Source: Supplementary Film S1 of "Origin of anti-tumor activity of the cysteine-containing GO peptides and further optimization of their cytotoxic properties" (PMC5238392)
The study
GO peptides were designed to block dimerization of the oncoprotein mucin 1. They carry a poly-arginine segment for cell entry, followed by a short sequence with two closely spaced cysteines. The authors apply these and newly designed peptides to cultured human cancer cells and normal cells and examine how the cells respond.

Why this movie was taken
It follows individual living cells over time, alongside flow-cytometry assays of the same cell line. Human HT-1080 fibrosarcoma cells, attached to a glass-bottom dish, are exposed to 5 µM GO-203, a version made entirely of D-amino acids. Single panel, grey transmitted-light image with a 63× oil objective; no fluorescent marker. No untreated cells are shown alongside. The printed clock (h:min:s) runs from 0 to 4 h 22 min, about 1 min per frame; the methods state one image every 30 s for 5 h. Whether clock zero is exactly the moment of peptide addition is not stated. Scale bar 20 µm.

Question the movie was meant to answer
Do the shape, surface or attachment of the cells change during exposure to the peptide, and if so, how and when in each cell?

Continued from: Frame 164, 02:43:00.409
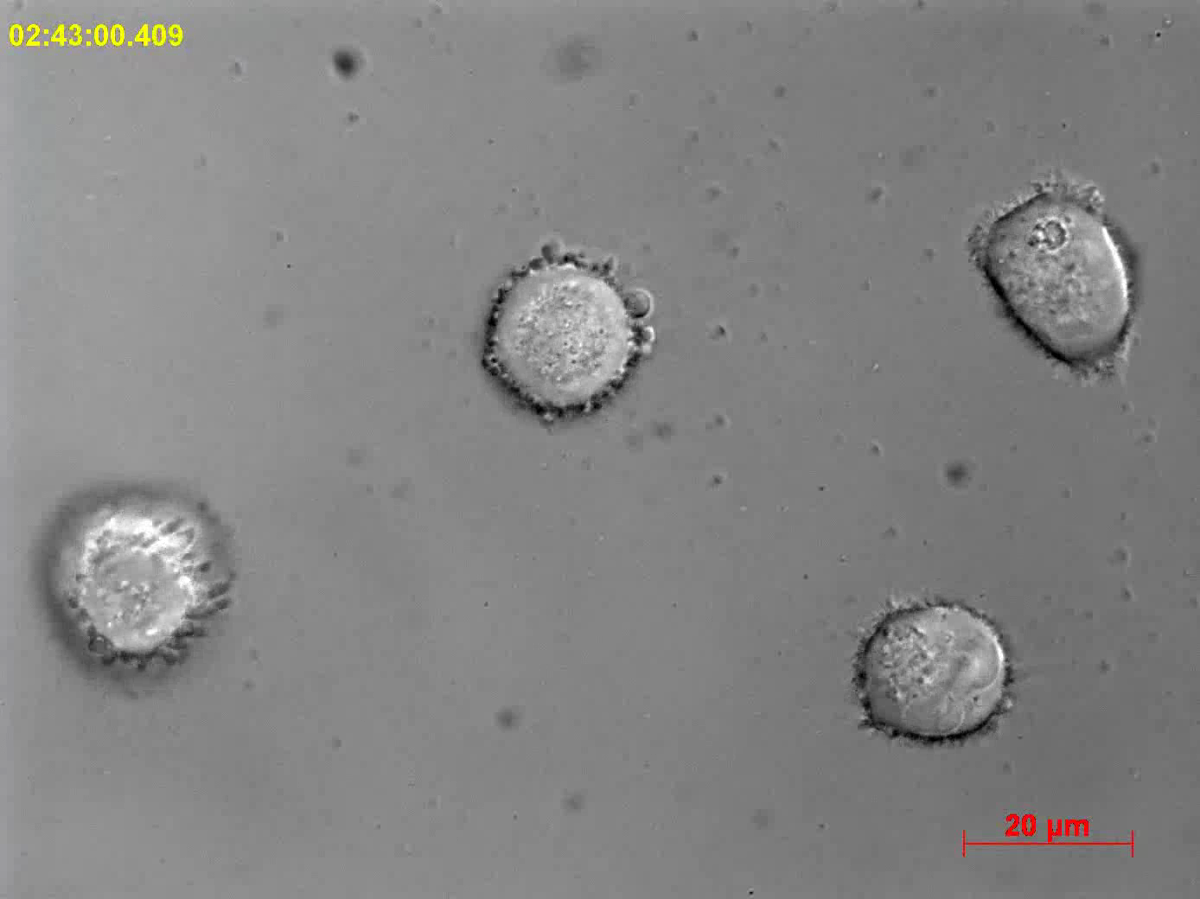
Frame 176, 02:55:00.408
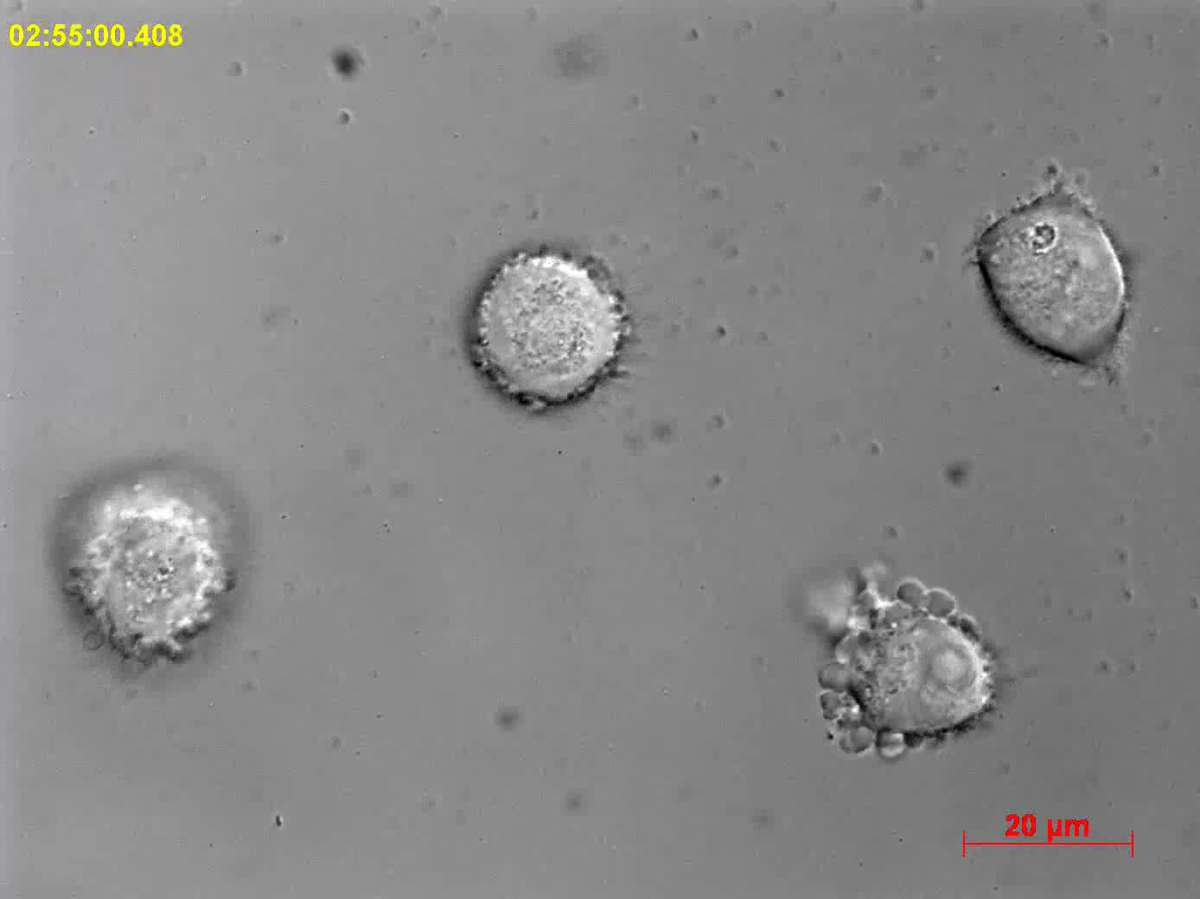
The lower cell's quiet phase was reversible. After nearly half an hour without large blebs, still smooth at 171 min, it burst into blebbing within two minutes, mostly on its organelle-rich side. By 175 min a cluster of round blebs, many 3–4 µm wide, crowds that flank, with one lobe rising out of focus, while the main body has narrowed. Myosin contraction probably surged and squeezed cytoplasm through weak cortex there; the nuclear side, still smooth, held. An intact membrane and active cortex fit this better than loss of pressure.

The isolated cell also threw out one bleb, about 8 µm wide, at 167 min and had absorbed it by 169 min. Lifted or not, it can still rebuild cortex. Its blurred overhang persists and its projections have shortened, but it remains in place.

The central cell withdrew its bleb by 165 min. Its body has shifted slightly away from new-looking fibres on its right and its rim is blurring, perhaps an early sign of lifting. The upper cell stays smooth and anchored, its pointed lower end lengthening briefly before blunting.

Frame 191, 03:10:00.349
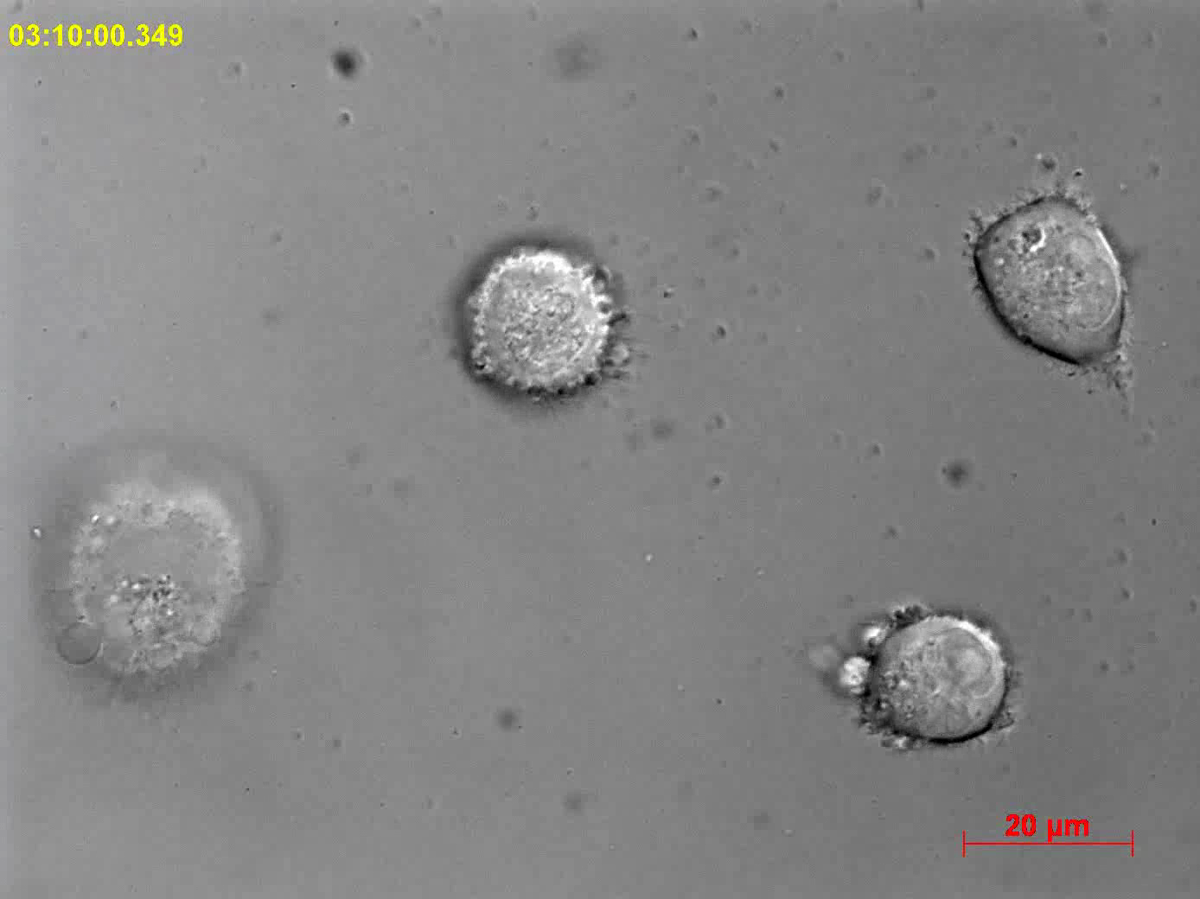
The isolated cell has probably lost its plasma-membrane barrier, the first sign here of lytic death rather than reversible contraction. A smooth bleb on its lower left grew to a clear balloon about 8 µm wide by 185 min, as rounded lobes replaced its projections. By 188–190 min its body had become pale and slightly broader, while granules stayed sharp in a cluster. Such fading suggests protein leaking out and water entering, lowering the cytoplasm's refractive index; lifting could blur the rim, but sharp granules argue against defocus alone. Without a permeability dye, rupture is inferred, and apoptosis turning secondarily necrotic or direct lysis both fit.

The lower cell still recovers: beaded chains of blebs, strongest around 180–185 min, were mostly absorbed by 190 min, leaving a smooth body with a few clustered knobs. Its cortex can therefore still recapture membrane.

The central cell has narrowed slightly beneath a broader blurred rim, with larger knobs on its right, supporting gradual lifting. The upper cell stays anchored and bleb-free, its nuclear outline clearer.

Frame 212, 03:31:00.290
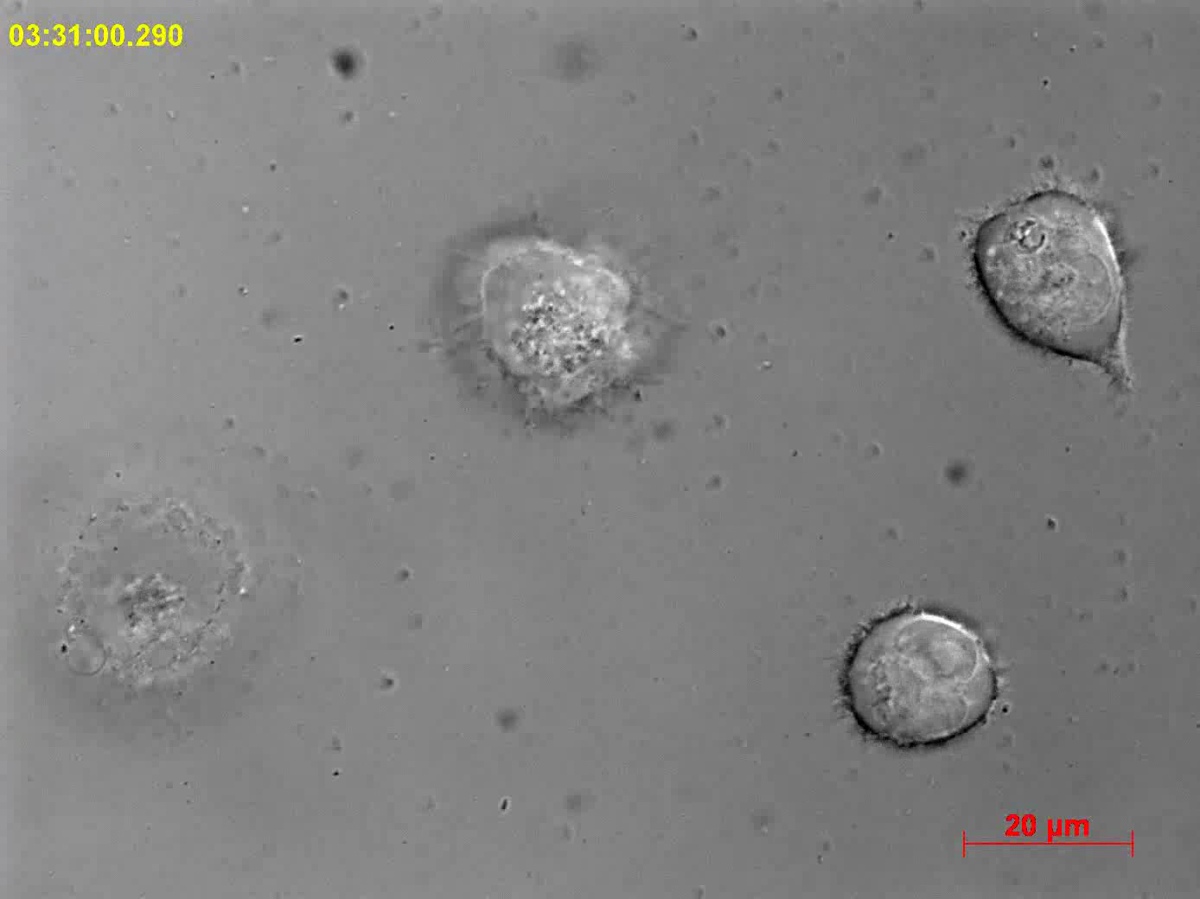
The isolated cell has become a ghost, strengthening the inference that its plasma membrane failed. Its cytoplasm faded steadily until it nearly matched the medium, leaving a granular remnant and a dotted rim, as expected when soluble protein leaks out. What remained of its balloon bleb, a thin-walled sphere about 5 µm wide, stayed in place without being retracted, so cortical repair has probably stopped.

The central cell is now probably following. Its knobs swelled into lobes by about 208 min, then within three minutes its upper side became pale and smoothly outlined while coarse granules gathered opposite. It broadened from about 16 to 20 µm, suggesting water entry and loss of cortical control. Fibres still radiate from it, so it remains in place. Neither cell has split into apoptotic bodies, which leans toward lysis but does not exclude earlier apoptosis.

The lower cell absorbed its last blebs by about 200 min and rounded smoothly with short spikes. The upper cell stays anchored, its lower end drawn to a point. Both keep strong contrast and clear nuclear outlines, suggesting intact membranes.

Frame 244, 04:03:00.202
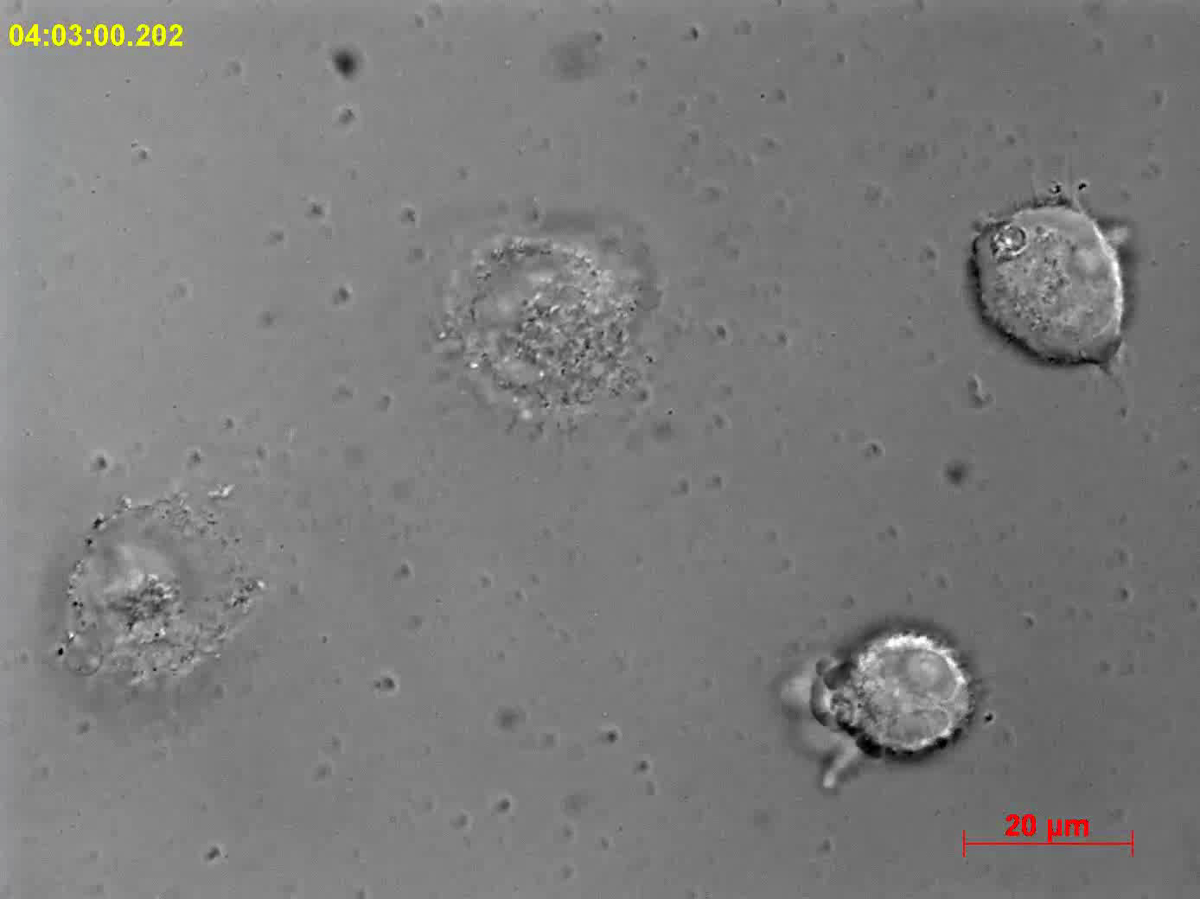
The central cell has now also become a ghost, so its membrane barrier has almost certainly failed. Within five minutes its lopsided pallor evened out into a round, granular disc; it then broadened to about 23 µm by 227 min while its contrast kept draining, as expected if protein leaks out and water enters. Around 238 min a thin, clear balloon bulged at its upper right, probably membrane no longer held by cortex. The isolated cell's remnant stays in place, flattening from a round disc into an angular outline, and never recovers contrast.

The lower cell still contracts. It stayed smooth until about 237 min, then threw out lobes from 238 min as it narrowed by about 2 µm, and by 243 min bears a long projection, again from its organelle-rich flank. Its nucleus and nucleolus remain crisp, arguing for an intact membrane, but its newly blurred rim resembles that of the two dead cells before they lysed.

The upper cell has drawn in most of its pointed end and carries a small bleb on its right, so it too is losing anchorage. Blebbing recurs late, but lysis has so far struck only the two cells whose large-scale blebbing subsided first.

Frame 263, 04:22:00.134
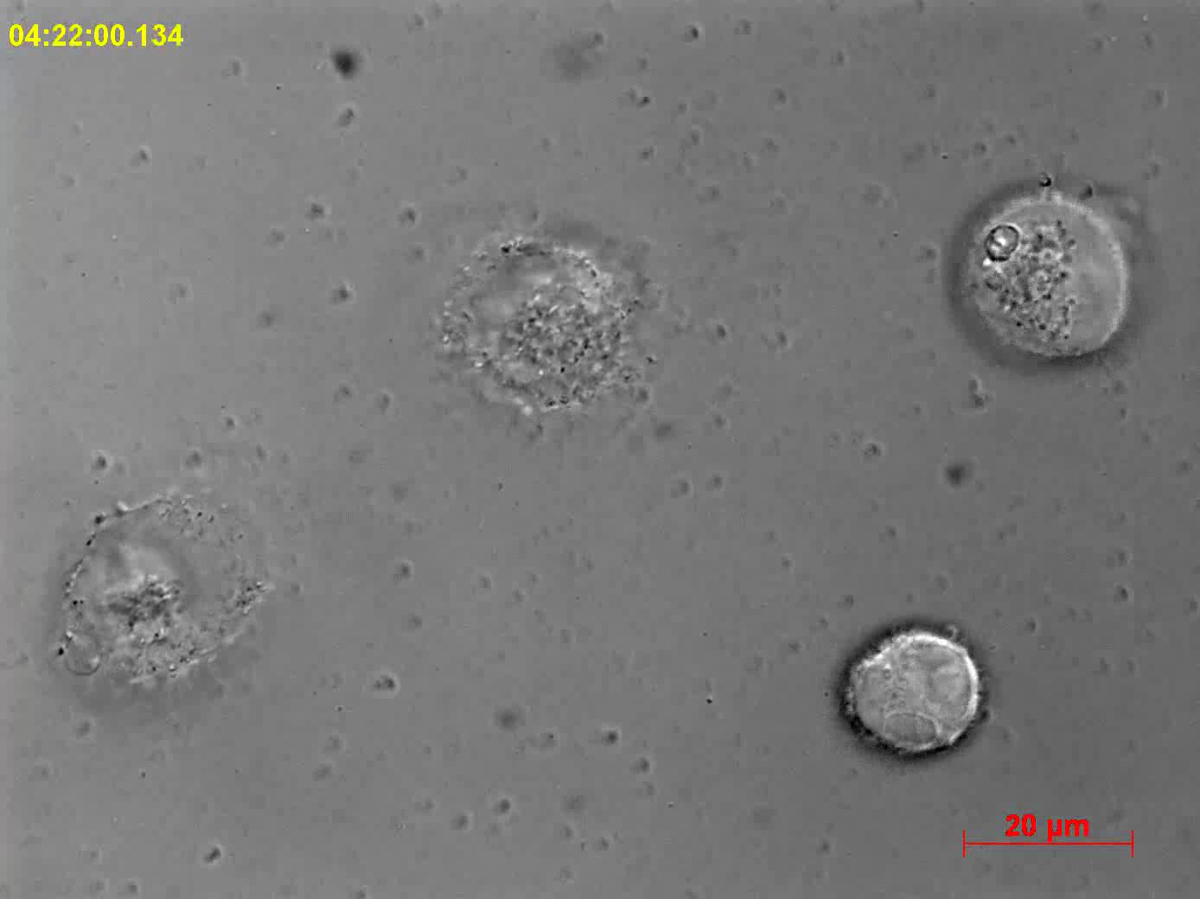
The upper cell has probably just lost its membrane barrier, the third to do so. It kept strong contrast until 259 min while its granules coarsened and its lower point shortened, its organelles already gathered beside the vacuole, opposite the nuclear side, by about 250 min. By 262 min it was round, slightly broader and paler, with the nuclear side clear. The central cell began fading with a similar lopsided look, so water entry and cortical failure are likely, though detachment may blur its rim.

This cell was the last to round and had shown no large-scale blebbing since 154 min. Neither early rounding nor a fresh burst of blebs is therefore required for lysis.

The lower cell's lobes narrowed to a stalked balloon by 249 min, which then shrank against the body and was gone by 256 min with no free sphere left nearby, so it was most likely reabsorbed. Its crisp nucleus and strong contrast suggest an intact membrane. The ghosts show no recovery. Asynchronous contraction, blebbing and detachment thus lead toward lysis without visible apoptotic fragmentation, but without controls peptide causation remains an inference.

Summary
HT-1080 cells stay spread while actin protrusion and adhesion balance actomyosin contraction, and a cortex holds the plasma membrane. Under GO-203 that balance shifted cell by cell. The central cell was already blebbing at clock zero, while the other three were spread and ruffling. The isolated cell domed by 8–15 min, partly flattened, then blebbed from about 59 min. The lower cell contracted at about 43 min and blebbed by 51 min, the upper cell put out its first brief blebs at 63 min, and contraction dominated all four by about 81 min. Blebs turned over within minutes, quiet rounded phases alternated with new bursts, and the lower and central cells each respread once. Until about 3 h every cortex could thus still recapture membrane, probably driven by fluctuating myosin tension; the lower cell's still could at 256 min.

Cells then began to fail. The isolated cell paled by 188–190 min, the central cell by about 211 min and the upper by 262 min. Their fading contrast and clustered granules suggest membrane rupture and protein loss. The lower cell, rounded and still high in contrast, was probably intact at the end.

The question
Yes: shape, surface and attachment all changed, asynchronously. Every cell lost its spread footprint, as frames from 0, 18 and 94 min show, and every cell blebbed at some stage. Blebbing came and went; by 163 min it had largely quieted, but it returned in the lower cell at 173–190 and 238–254 min. Attachment weakened as retraction fibres appeared and rims overhung, but no cell or remnant floated away. By 262 min two cells were ghosts and a third was paling.

The movie answers clearly what changed and when in three cells; the central cell's onset is missing because it was already blebbing. It answers only partly whether the peptide was responsible: there is no untreated control, clock zero is uncertain, and only four cells were followed.

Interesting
Blebbing switched on and off within minutes, with quiet phases of up to nearly 50 min in the isolated cell; the upper cell had no large-scale blebs for over 100 min before it paled. This could reflect bursts of Rho/ROCK activity rather than steady cortical decay. I am confident of the switching, less so of the cause. A RhoA sensor, labelled myosin and ROCK inhibition would test it.

The three failures did not look alike beforehand. Lobes swelled over the isolated and central cells in the minutes before they paled, whereas the upper cell paled with no large blebs. The central and upper cells paled with granules crowding one side, but in the upper cell that asymmetry was there before. Cycling blebs are therefore not needed for lysis, while the last, unretracted swelling may be part of cortical and membrane failure. My confidence is moderate, with three cells. A permeability dye with a caspase reporter, plus caspase inhibitors, thiol antioxidants or NINJ1 knockout, would order the steps and test mechanism.

Small particles accumulated on cell-free glass. Roughly 15–20 were countable there from 18 to 160 min, about 34 at 200 min and about 100 by 240 min, with no further rise by 256 min. Most thus settled after the first cell had paled, which fits debris released by lysis, though cells outside the field, shed vesicles or peptide aggregates could also supply them. The timing is clear; the origin is a guess. Cell-free dishes with peptide, untreated cells and labelled peptide or membrane would distinguish these.

